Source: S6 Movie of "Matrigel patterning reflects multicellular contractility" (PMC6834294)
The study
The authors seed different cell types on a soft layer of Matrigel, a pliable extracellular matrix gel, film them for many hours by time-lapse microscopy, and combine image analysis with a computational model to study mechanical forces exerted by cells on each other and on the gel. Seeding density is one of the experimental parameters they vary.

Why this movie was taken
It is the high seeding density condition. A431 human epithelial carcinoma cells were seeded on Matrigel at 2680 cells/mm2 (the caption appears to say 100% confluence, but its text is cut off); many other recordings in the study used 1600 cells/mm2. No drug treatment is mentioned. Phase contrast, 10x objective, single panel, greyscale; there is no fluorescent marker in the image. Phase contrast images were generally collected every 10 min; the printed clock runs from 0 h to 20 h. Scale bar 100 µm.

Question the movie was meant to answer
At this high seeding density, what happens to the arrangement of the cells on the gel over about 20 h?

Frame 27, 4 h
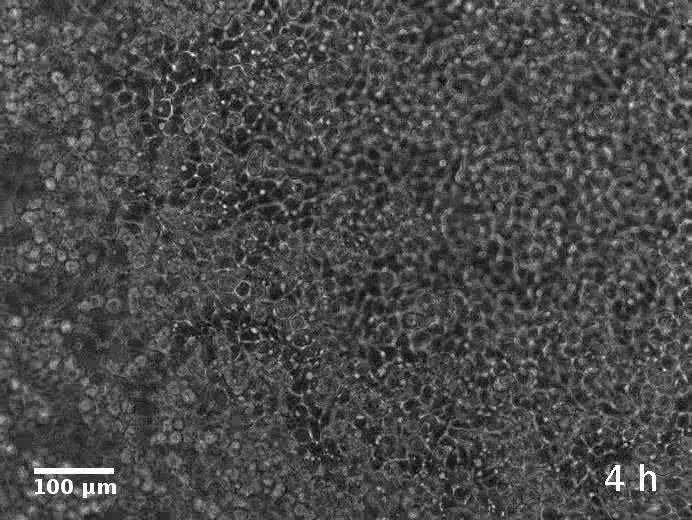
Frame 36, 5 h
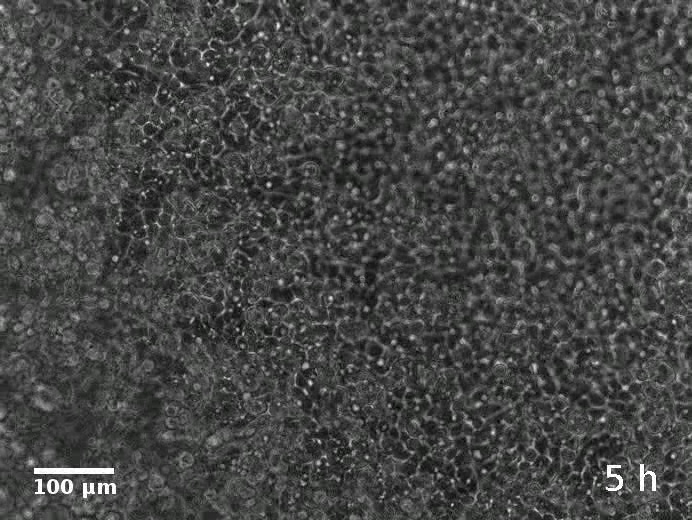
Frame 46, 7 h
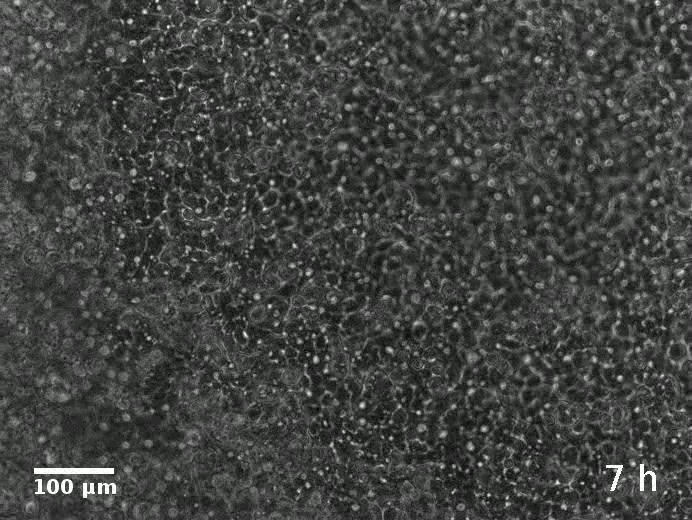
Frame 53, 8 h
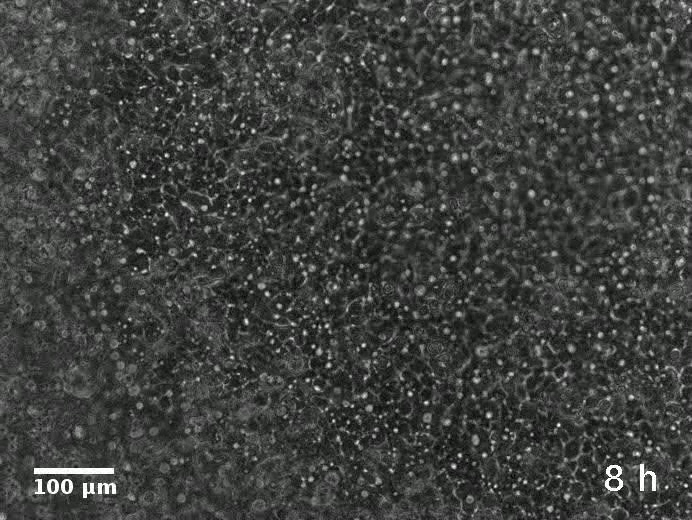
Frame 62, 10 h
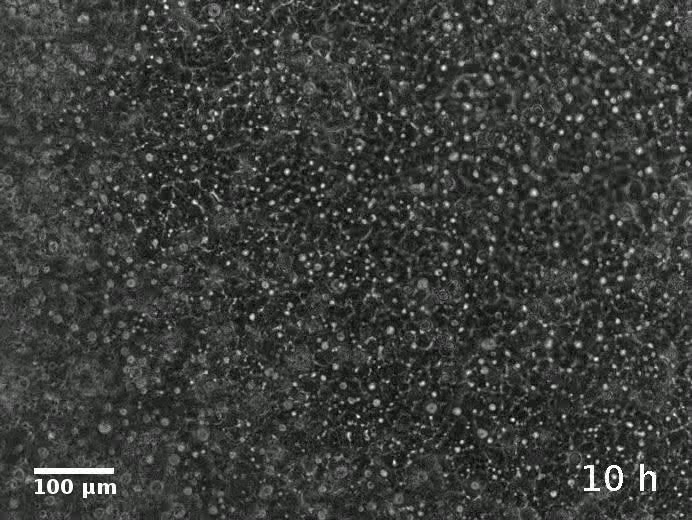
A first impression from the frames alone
A confluent A431 layer loses over a third of its landmark-to-landmark area without opening. Seen: bodies on opposite sides approach each other for about 16 h. The notes estimate roughly 18% shortening across and 24% from top to bottom, i.e. about 38% less area between landmarks, yet cells fill every frame with no tear, cord or node. A still view suggests a static monolayer; only tracking reveals the flow. Known: actomyosin contraction of epithelial cells can deform Matrigel. Inference: at this density the same contraction that opens sparser layers is converted into inflow from outside the field plus thickening or cell loss. Density would then change the outcome of contraction and not whether it occurs. Soft late focus could hide small gaps.

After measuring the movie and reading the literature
A "stable" full cell layer keeps shrinking inward
In the one film of it, a fully packed layer of cancer cells on soft gel, described by its authors as simply staying a monolayer, draws together and loses about 39% of the area between landmarks in 16 hours with no gap opening in view; what drives this, where the space opened and whether cells pile up or are lost were not tested.

The tests that would show cause are missing: no inhibitor, gel beads, cell-free gel or second field was filmed at this density, and there is one such recording. What follows is a measured movement (1 of 1 film) and an inferred cause.

The paper uses this film to show that A431 cells seeded densely on Matrigel keep a confluent monolayer, and cites it as 'stable', consistent with a yield-stress threshold. The layer stays closed in view, but it does not stay still.

Local image correlation shows landmarks drawing together. Between frames 27 and 127 lengths fall to 0.81 across and 0.75 vertically, and the area between landmarks to 0.61 (within-field bootstrap 0.60-0.63). Area is lost in 96 of 100 frame steps and in all four quadrants, though late horizontal shortening is twice as strong on the left. The method recovers a synthetic contraction and reads zero on a null pair. Tracked bodies agree (0.744 against 0.744, frames 62-127), even with a tracker assuming no strain. Warping by the measured contraction aligns late frames where translation does not, but barely discriminates before frame 43. Masking bright bodies changes little, and no stationary layer appears in focus. No gap over 30 µm occurs in any of 127 frames, while the same test finds gaps above 200 µm in three sister films. The 'still region' wanders, so it is no special sink.

Sister films suggest a cause. Covered tissue contracts in 4 of 4 other movies, always around openings. By one method this layer converges at 0.48% per frame in the first half, sparse control at 0.83, and blebbistatin or Y27632 panels at 0.16-0.18. Against this, blebbistatin reaches 0.38 in the second half, near this layer's 0.44. The paper reports faster wound opening at higher density. Cell contractility is thus the leading inference, not a demonstration. The paper's own simulation at full coverage opens holes after about 3 h; this field does not.

Two parts of the first reading stay open. Thickening or cell loss cannot be decided, and cell-scale texture tightened less than shrinkage predicts. The wells are 6 mm wide, so inflow into 0.57 mm2 requires stretch, a hole or a retracting edge elsewhere; 'without opening' holds only for this field.

The nearest opened paper, from the same group, quantified myosin-driven convergence in dense mesothelioma cultures. Mechanism and measure are known. New is only that this 'stable' A431 layer compacts by over a third, a modest case that qualifies the paper's wording.

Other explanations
(1) Optical, stage or compression artefact: <3%. Drift gives no divergence; refocusing cannot change lengths by 20%; warp, sign-flip and two tracking methods agree.
(2) Loose cells or debris converging over a still sheet: ~10%. Masked background moves identically; no zero-shift peak. An upper cell layer moving over an out-of-focus base is not excluded; early frames show out-of-focus round cells.
(3) Passive gel slump, sliding on a curved gel surface, or peeling not driven by cells: ~15%. Inhibitor panels converge more slowly in the first half, but they are at lower density, blebbistatin catches up later, and there is no cell-free control.
(4) A hole or free edge just outside the field as the source of room: compatible with the main explanation, ~40%; untestable in one field. S8 shows tissue converging beside an expanding wound.
(5) Contraction into a local node: ~10%. No node visible and the stagnation point wanders.

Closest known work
Nearest: PMC7675981 (opened; same group). High-density mesothelioma cultures converge by myosin-II contractility, measured as field-of-view velocity divergence (9.5-17.6%/h), cut 40-50% by Y27632. Same: convergence of dense cells quantified by divergence. Differs: culture dishes, days, discrete nodules; here A431 on Matrigel, 2.2-3.8%/h, no nodule or gap. Left as new: the measured compaction of a layer described as stable.
PMC6834294 (source, opened): same cells and gel; contraction reported with holes, S6 called stable.
PMC13469578 (passages opened): model of spontaneous holes in confluent monolayers at low substrate friction; here no hole.
PMC8046983 and PMC3599259 (abstracts only): confluent sheets contract after release; no release was made here.
PMC4149355 (abstract only): MDCK sheet folds inward from its periphery under collagen.

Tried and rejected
Texture frequency and bright-body counts as density readouts: inconclusive; shrinking frame 62 digitally gives the same saturated count (58.5) as frame 127, and texture rises less than shrinkage predicts.
Pixel warp before frame 43: too weak to discriminate; early values rest on short-step PIV.
Fixed convergence centre: rejected. Spatially uniform contraction: rejected for late x-shortening.
Static background layer: no evidence in focus.
S3 factor 0.23 is treated as overestimating contraction, because covered area falls only 0.84 to 0.35. In S4, material factor 0.75 and covered-area ratio 0.72/0.98 agree.
Blebbistatin as a clean slow control: holds in the first half only.

